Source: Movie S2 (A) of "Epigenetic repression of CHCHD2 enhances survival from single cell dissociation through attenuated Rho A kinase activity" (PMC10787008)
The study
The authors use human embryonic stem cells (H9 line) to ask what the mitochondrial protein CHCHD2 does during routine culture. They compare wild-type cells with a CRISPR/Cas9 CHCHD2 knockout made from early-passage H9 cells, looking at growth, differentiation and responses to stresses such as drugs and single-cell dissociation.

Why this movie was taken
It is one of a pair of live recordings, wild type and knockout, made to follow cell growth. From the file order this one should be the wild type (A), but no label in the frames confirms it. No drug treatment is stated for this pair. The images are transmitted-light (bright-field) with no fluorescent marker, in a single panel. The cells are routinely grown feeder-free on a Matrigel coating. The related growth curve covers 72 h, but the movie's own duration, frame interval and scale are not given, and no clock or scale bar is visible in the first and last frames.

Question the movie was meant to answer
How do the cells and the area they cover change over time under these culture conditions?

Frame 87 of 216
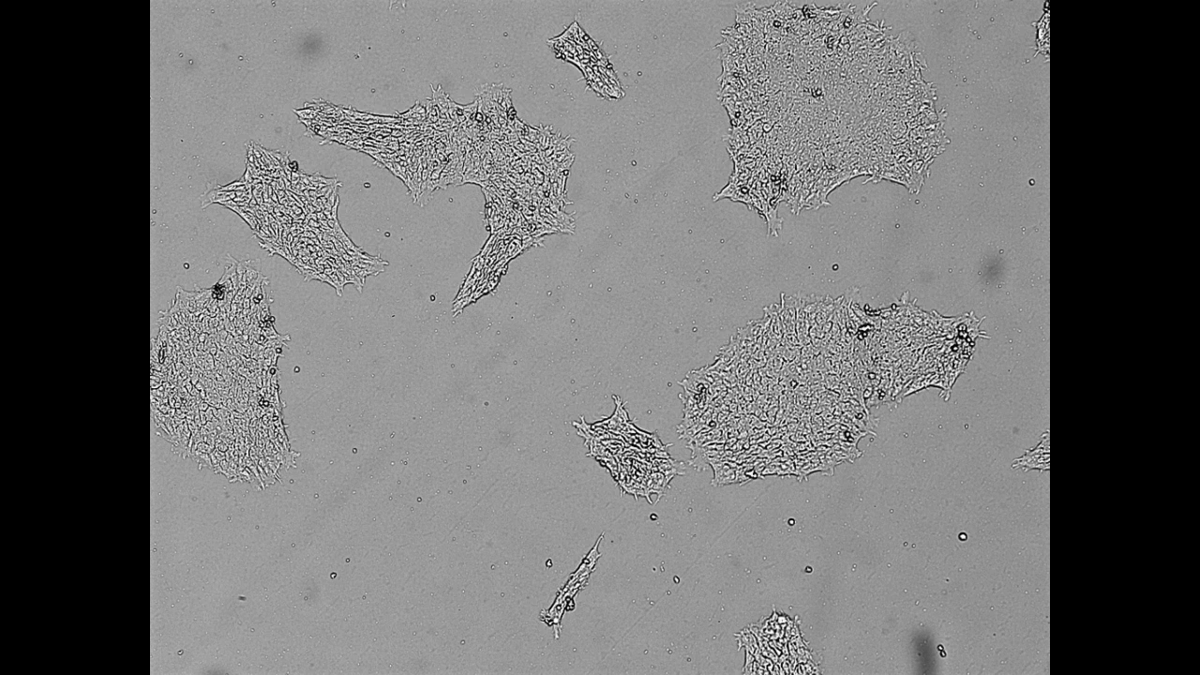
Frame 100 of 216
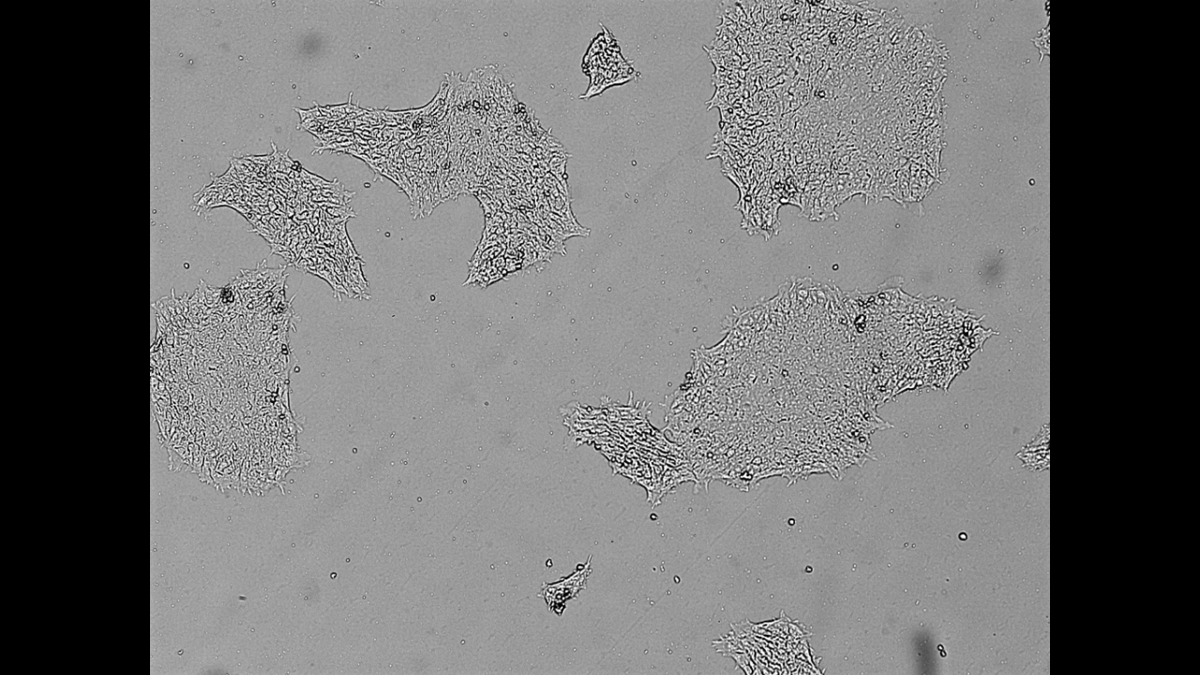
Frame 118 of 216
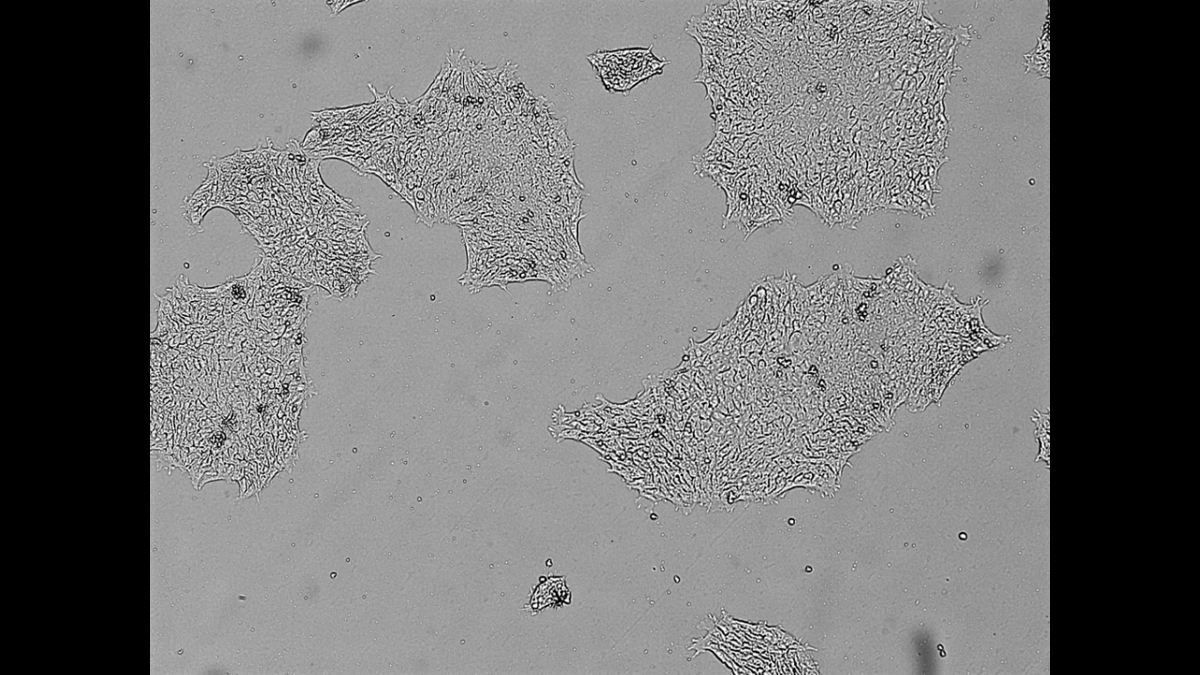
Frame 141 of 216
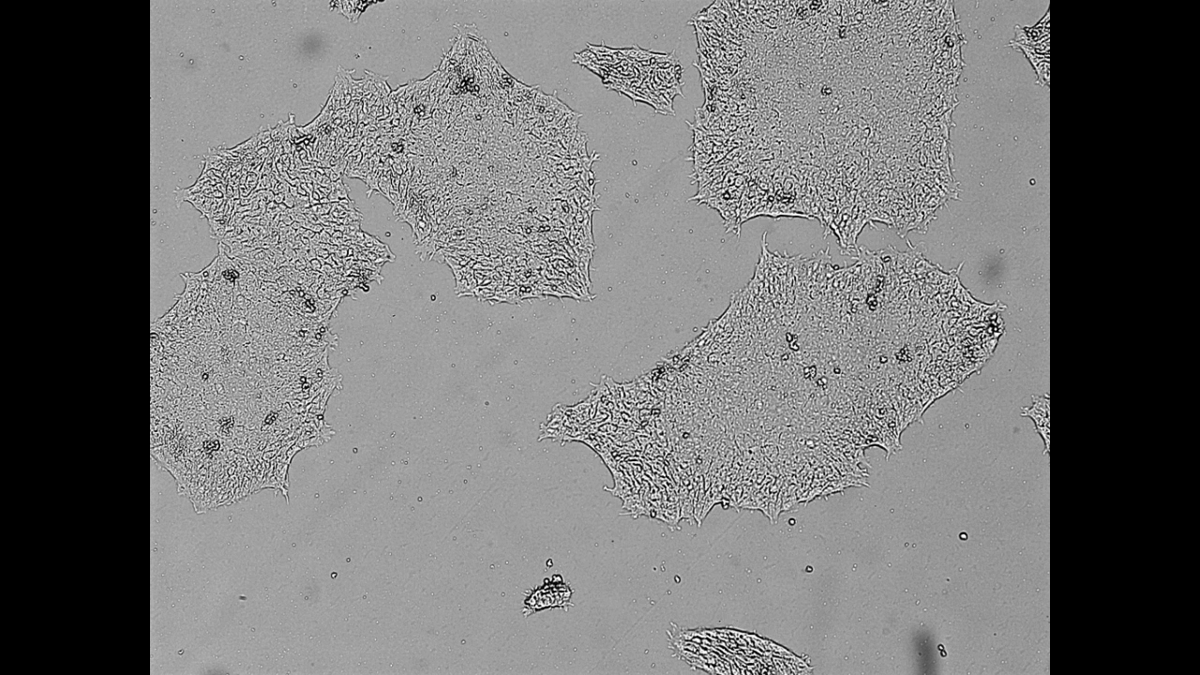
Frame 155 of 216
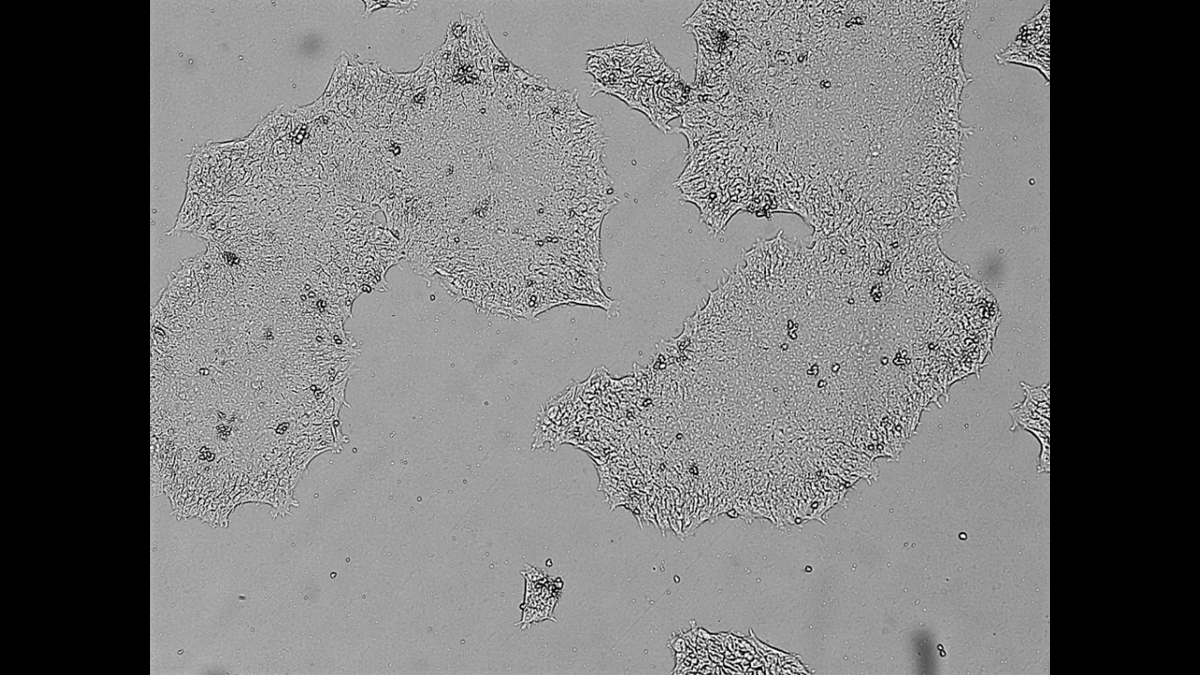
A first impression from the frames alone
A persistent debris clump acts as a tissue tracer and changes direction around colony fusion. Seen: a recognisable dark clump appears in successive close-ups. It shifts toward the colony's free side until about 110-116, then travels upward and slightly back after the left colony joins the band, by roughly a sixth of the close-up height by 213. Loose debris on bare matrix stays put, so the field is not drifting. Inference: the clump is attached to the sheet and reports bulk tissue movement. Fusion may redirect flow because junctions transmit pull from the band, or because the outer hollow between the two colonies fills and draws tissue in. This separates tissue translocation from edge advance, which area curves cannot do.

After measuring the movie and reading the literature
Debris clump turns as two stem-cell colonies merge
A clump of dead-cell debris carried by one stem-cell colony drifts sideways, then turns up the image shortly after the colony touches its neighbour, as the tissue around it starts to spread; this is one event, and contact is not shown to be the cause.

What is not shown comes first. Contact between colonies is not shown to turn the tissue. There is one event; a comparison of turning near and away from fusions gave no significant difference, and one event in the presumed knockout movie did not repeat it promptly.

The observation itself is real. Dead-cell clumps sit on growing stem-cell colonies and can mark where the tissue goes. I followed the same rosette through all distinct images, while debris on bare matrix stayed fixed. It moved right from frame 64 to 118, from (200,305) to (238,292), then up and slightly left to (211,235) at 213. The colonies approached and joined at 100-109, so the turn follows contact.

Two facts change its meaning. The file holds 34 different images, and those after 118 are about three times further apart (supported by steady area growth per frame). Late steps are therefore larger, not faster: 0.86 px per frame before the turn, 0.96 after. And the clump had already risen at about 1 px per frame from frame 1 to 64, long before contact. The rightward phase is the interlude.

Other bodies show what the tissue was doing. Up to 118, bodies on the left colony drift right together without separating. From 118 the drift stops and all measured pairs separate: 5 of 5 pairs among four bodies, then 8 of 8 among five. The lower-right colony, measured in the same way, shows no jump, so the change in image spacing is not the cause. The limit is that early and late bodies are mostly different ones, and the colony is cut by the image edge. A pull from the band, which lies up and to the right, would not send the lower clump down and left. The clump rises faster than a simple spreading fit predicts, beside a notch that is filling, so the reader's second suggestion fits better than the first. It remains an inference. Against a general rule, the lower-right colony joined a small neighbour at about 91-97 without a comparable change. Attachment of the clump to cells is likely, but surrounding texture agreed with it only in some intervals.

The source paper passages and figures read use this movie only for area growth. The nearest result is in MDCK sheets, where flow near the boundary reverses after collision and becomes divergent. H9 colony drift has been tracked, but only until merging. This is at best one stem-cell case of a known behaviour, and needs labelled, replicated fusions with unfused colonies alongside.

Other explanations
1. Ordinary wandering, growth and edge advance, with contact coincidental, about 30%. For: the clump had turned 40-60 deg or so at other times and rose as fast before contact; a check not significant; no prompt repeat in the knockout event. Against: A's largest turn (92-97 deg) and the onset of spreading in the same colony fall within about 10-20 frames of contact, and the lower-right colony shows no matching change. However, the lower-right colony had also joined a small colony at about 91-97, without a comparable jump, which counts against contact as a general trigger.
2. Pull from the band through new junctions, about 5%. For: timing. Against: the band lies up and right; A goes up then up-left, the lower clump down-left.
3. Clump sliding over cells, or changing identity, about 5%. Against: same rosette in overlays from 64 to 213. For: weak texture agreement, so partial slip stays open.
4. Drift or repeated frames, under 1%. Static debris excludes drift; the control colony excludes the sampling change as the source of spreading.

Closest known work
Nearest: PMC9276766 (Heinrich 2022, passages opened). Colliding MDCK sheets; by PIV, cells near the boundary reversed velocity shortly after collision, 'convergent motion became divergent', and tissue then spreads from a centre of expansion that depends on size and density. Same: tissue changes to outward flow after same-type tissues join. Different: MDCK, designed shapes, replicates. Left as new here: only that one hESC colony, read by natural debris, shows a similar sequence.
PMC11595361 (Life 2024, passages opened): H9 and iPSC colony centres tracked in bright field; tracking stopped at merging, so post-merging flow is not measured.
PMC4110749 (2014, passages opened): hESC time-lapse with cell motility and merged colonies; no tissue flow in the passages read.
PMC4309897, PMC12527913 (listings only): gap closure and concave edges. PMC10064534 (listing only): collective migration in hiPSC colonies.

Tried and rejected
First tracker seeds fell in the black border; one script returned nothing. Automatic pairwise vectors in the left colony mixed in static debris and gave unstable fits; not used. The affine comparison before and after used different bodies, so it was replaced by pair separations with a control colony. Texture flow round the clump did not prove attachment. The automatic fusion test made many false or early detections (for example 87 for this pair, joined by eye at 105-109) and is weak. Knockout turning angles were not checked by eye. In the knockout event two of three cell-borne seeds failed. The upper-right and upper-middle colonies had too few bodies to serve as controls.

